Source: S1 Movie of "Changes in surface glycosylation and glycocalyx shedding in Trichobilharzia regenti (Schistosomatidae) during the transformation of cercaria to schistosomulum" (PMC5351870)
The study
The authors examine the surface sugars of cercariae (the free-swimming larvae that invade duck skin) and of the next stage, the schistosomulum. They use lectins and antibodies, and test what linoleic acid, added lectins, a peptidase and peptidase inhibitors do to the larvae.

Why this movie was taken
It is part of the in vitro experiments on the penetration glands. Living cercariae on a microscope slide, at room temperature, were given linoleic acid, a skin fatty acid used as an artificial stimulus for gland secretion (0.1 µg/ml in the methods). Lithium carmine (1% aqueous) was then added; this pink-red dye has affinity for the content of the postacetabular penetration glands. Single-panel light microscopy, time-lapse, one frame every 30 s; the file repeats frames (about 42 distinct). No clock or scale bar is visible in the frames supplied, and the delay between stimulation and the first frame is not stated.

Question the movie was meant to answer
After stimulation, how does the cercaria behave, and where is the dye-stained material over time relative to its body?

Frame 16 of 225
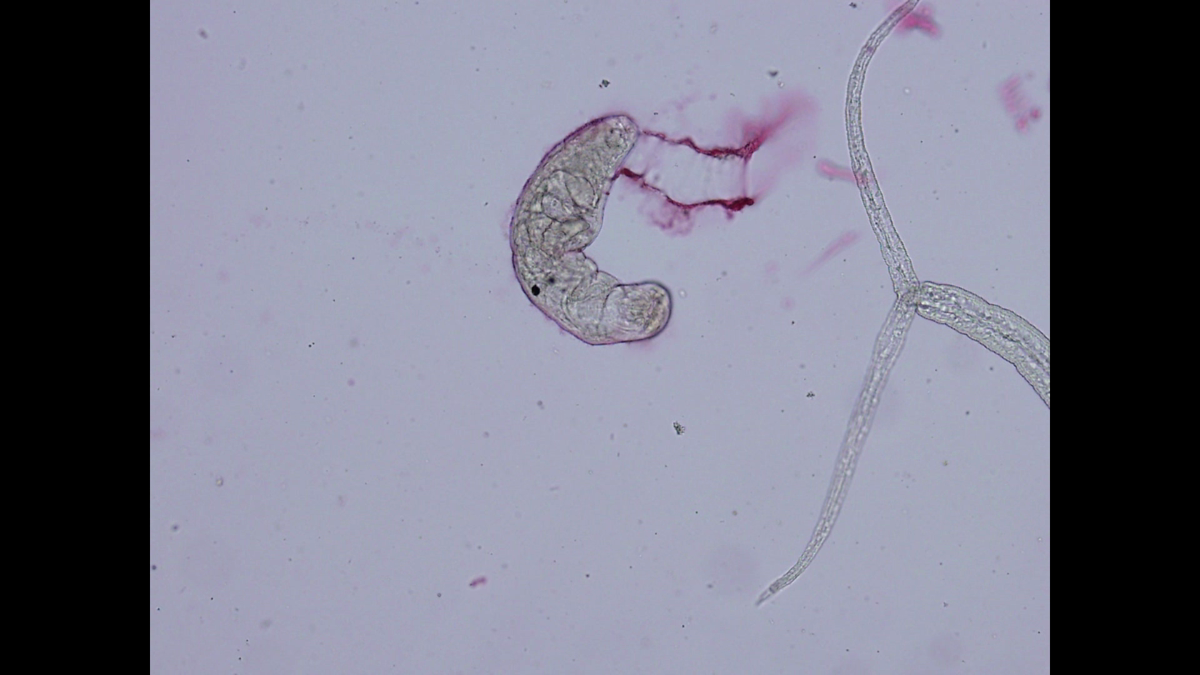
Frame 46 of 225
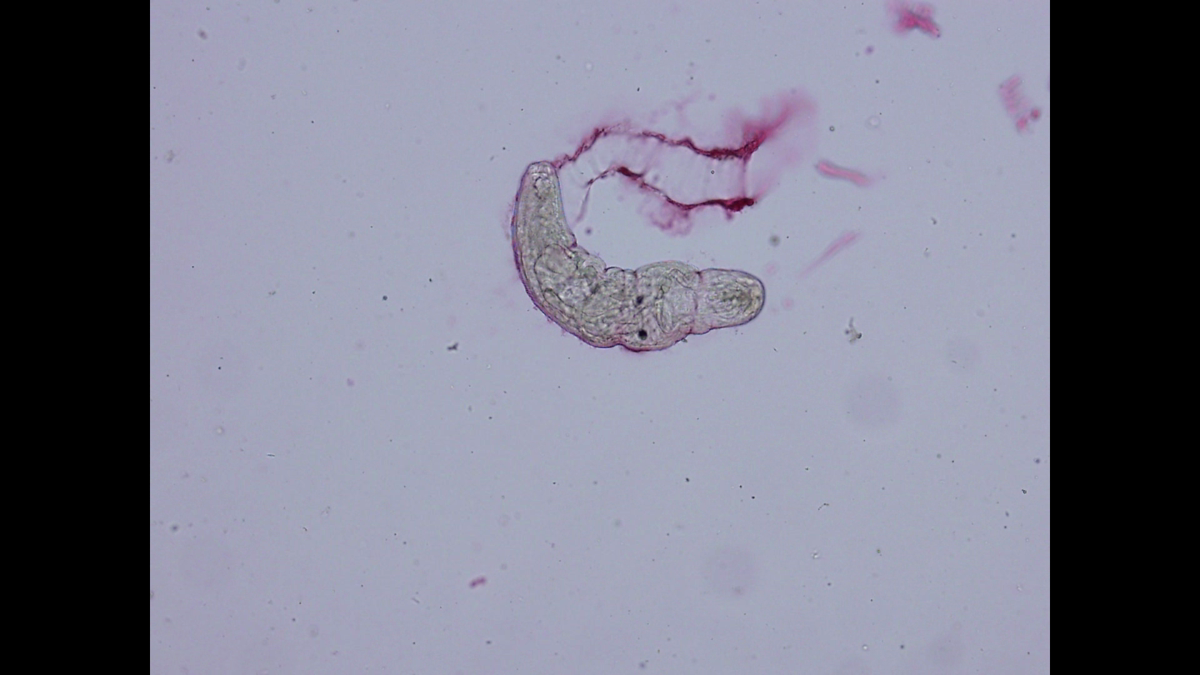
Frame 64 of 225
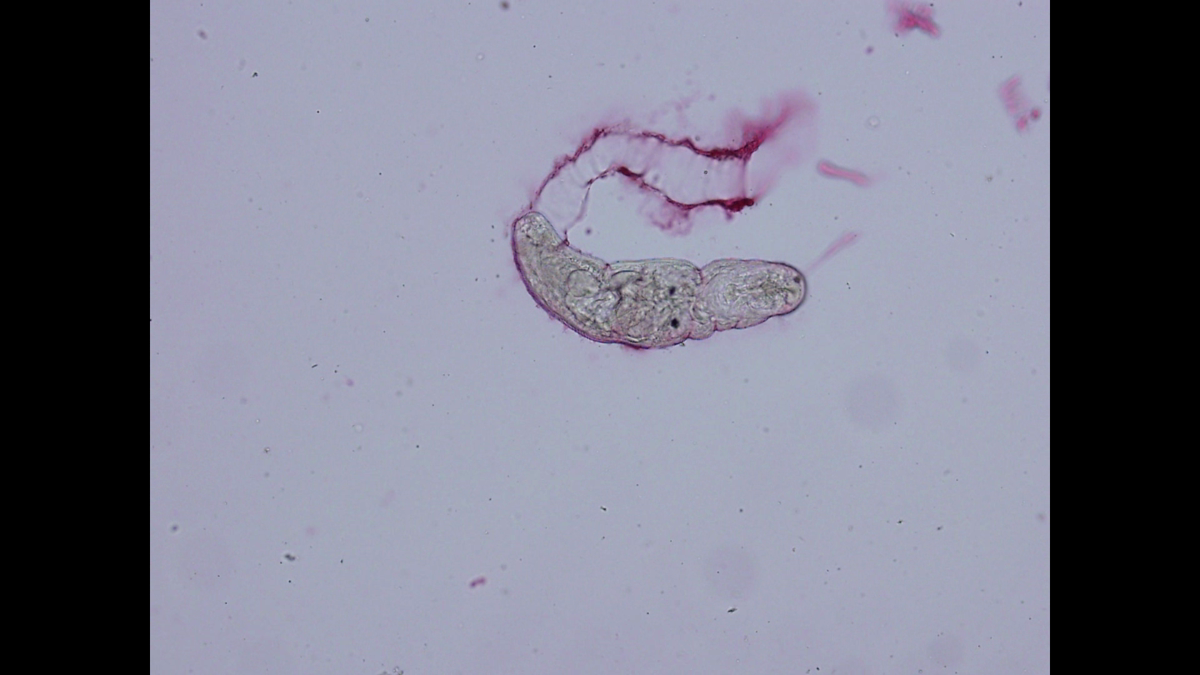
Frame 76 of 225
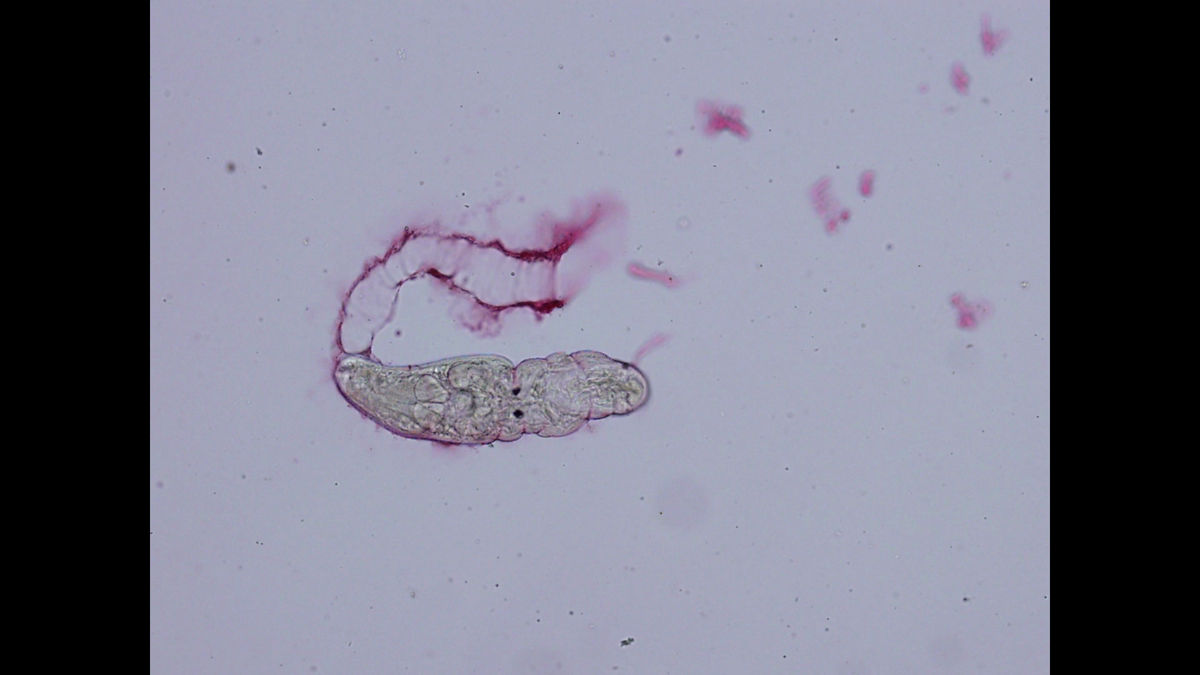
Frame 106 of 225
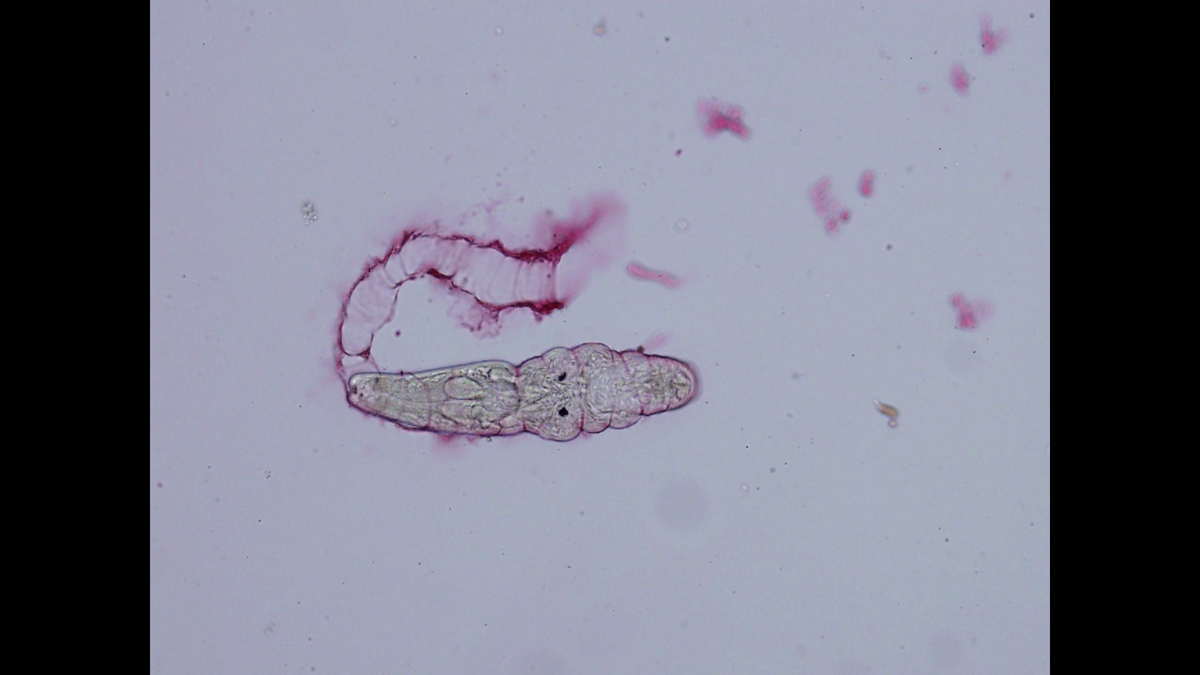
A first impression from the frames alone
The larva crawls out of an anchored tube that it keeps extending at the front. Seen: ropes, cross-bands and creases hold their places while eyespots, sucker-like body and hind end pass through, and new fixed creases appear on ground the larva had not entered at the start. Worn and vacated parts together reach about two body lengths. Inference: one preformed coat could hardly cover this distance with its landmarks fixed, so material is probably added near the head. In skin, such a tube might line the entry path or leave surface sugars behind, but that is a guess. No outflow from the head is seen.

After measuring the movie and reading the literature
Fluke larva lays a fixed tube while crawling
In one filmed bird-fluke larva, the body crawls forward through a dye-stained tube whose bands stay put while new fixed bands appear just behind its head; the authors already describe this as a "shedding tunnel" of gland secretions.

A Trichobilharzia regenti cercaria, stimulated with linoleic acid and stained with lithium carmine, leaves an empty pink tube behind it. The first reader proposed that the tube is anchored and keeps growing at the front. Two limits come first: this is one larva with no control movie, and no label separates gland secretion from old surface coat, so the cause is untested.

The observation holds. The file has 15 different images and one stage shift, corrected on the stained ropes. I unwrapped each image along the tube. The eyespots travel 372 px. With a free +/-80 px search, three bands in the rear tube stay within 2 px, and 4 of 5 bands on ground the head had not reached at the start stay within 7 px, apart from two late steps of one band where the match failed. The same matcher follows the moving eyespots at 8 of 8 steps in its working range. One band is matched both on the worn body and, after the rear has passed, in the empty tube, so it belongs to the tube and not to the worm. Nothing stained lies ahead of the head. The secure sleeve is about 1.9 body lengths long.

Several measurements narrow the claim. The foremost band is not fixed. Stain behind the head falls by about half in the last two steps, so the tube may have stopped growing, or be stretching, while the larva continues. A grain on the outer wall slips forward past a fixed band. Stain also rises in the old tube, so it cannot measure added material.

Addition at the head is still the better reading, at about 0.65. By step 11 the front ahead of one fixed band had lengthened about 2.5-fold, with two more fixed bands inside it. Published gland volumes would suffice for a sub-micrometre wall (my arithmetic). A pleated coat that stretches, or a film secreted before filming, remains possible.

The source paper already owns the main result. It says cercariae crawl through sticky products forming a "shedding tunnel" of gland secretions and possibly glycocalyx, citing this movie; prints this larva as Fig 3C and 3D; and finds that shedding starts at the apex, where the glands open. Fig 4 shows the tunnel on duck skin. In S. mansoni, labelled gland material marks a penetration tunnel in mouse skin (PMC2759291). What is left as new is the geometry in one larva.

Verdict: real, largely reported, mechanism only partly supported. Two-colour labelling of gland content and coat would decide it.

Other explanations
1) Preformed coat only, stretched or unpleated at the front (about 0.2). For: lectin ligand is found in tunnels; late fall of front stain and the unfixed foremost band fit stretching; 2.5-fold lengthening of a folded coat is not impossible. Against: bands inside the lengthening zone do not move apart once formed.

2) Thick secreted film laid on the front before filming and only spread backwards, with no ongoing secretion (about 0.15). For: the paper says secretions first cover the front and roll rearward, and larvae had 15-30 min of stimulation before dye. Against: tip rim stain is modest, 12-25 from step 4 against 7 at the unstained tail edge, so no large cap is evident. Not excluded. This rival keeps gland secretion but drops ongoing addition.

3) Body wrinkles or peristalsis: rejected for bands 395, 466, 526, 597 and 642, which stay while the body passes, with the matcher following the eyespots as control. Not rejected for 694.

4) Drift, focus or splice: rejected; the only shift is at frame 76 and is corrected.

5) Dye revealing an invisible tube already ahead: unlikely; nothing stained ahead in 14 of 14 testable steps, though an unstained film cannot be seen.

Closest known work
Nearest: PMC5351870 (opened): same larva, same tube, same cause and immune meaning. Left as new: only the kinematics (fixed bands, their birth behind the head, length budget) in this one larva.

PMC2759291 (passages opened): S. mansoni with CFDA-SE-labelled glands in mouse skin, time-lapse; gland material is released at the oral sucker as the larva advances and a trace marks a "penetration tunnel". Same: frontal deposition lining the path, in skin. Differs: species, and a fluorescent trail rather than a sleeve with fixed bands.

PMC3171358 (passages opened): gland volumes of T. regenti; used for the material budget.

PMC5017621, PMC4117452, PMC8639091: search hits only, not opened. Older S. mansoni and T. szidati reports of gland products along penetrating larvae are known only as cited in a check.

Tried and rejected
Stain as a measure of added mass: rejected, because the old tube darkens too. Band fixity in a +/-9 px window: too narrow to test motion, replaced by the +/-80 px test, which removed band 694 and the worn history of band 272. Automated grain tracking: inconsistent, replaced by enlarged images read by eye. Automated head tip: worked at 6 of 15 steps. Tube width by threshold: unusable, picks up debris. Seven literature searches gave no separate report of a banded, forward-growing sleeve; older non-open literature was not reachable.

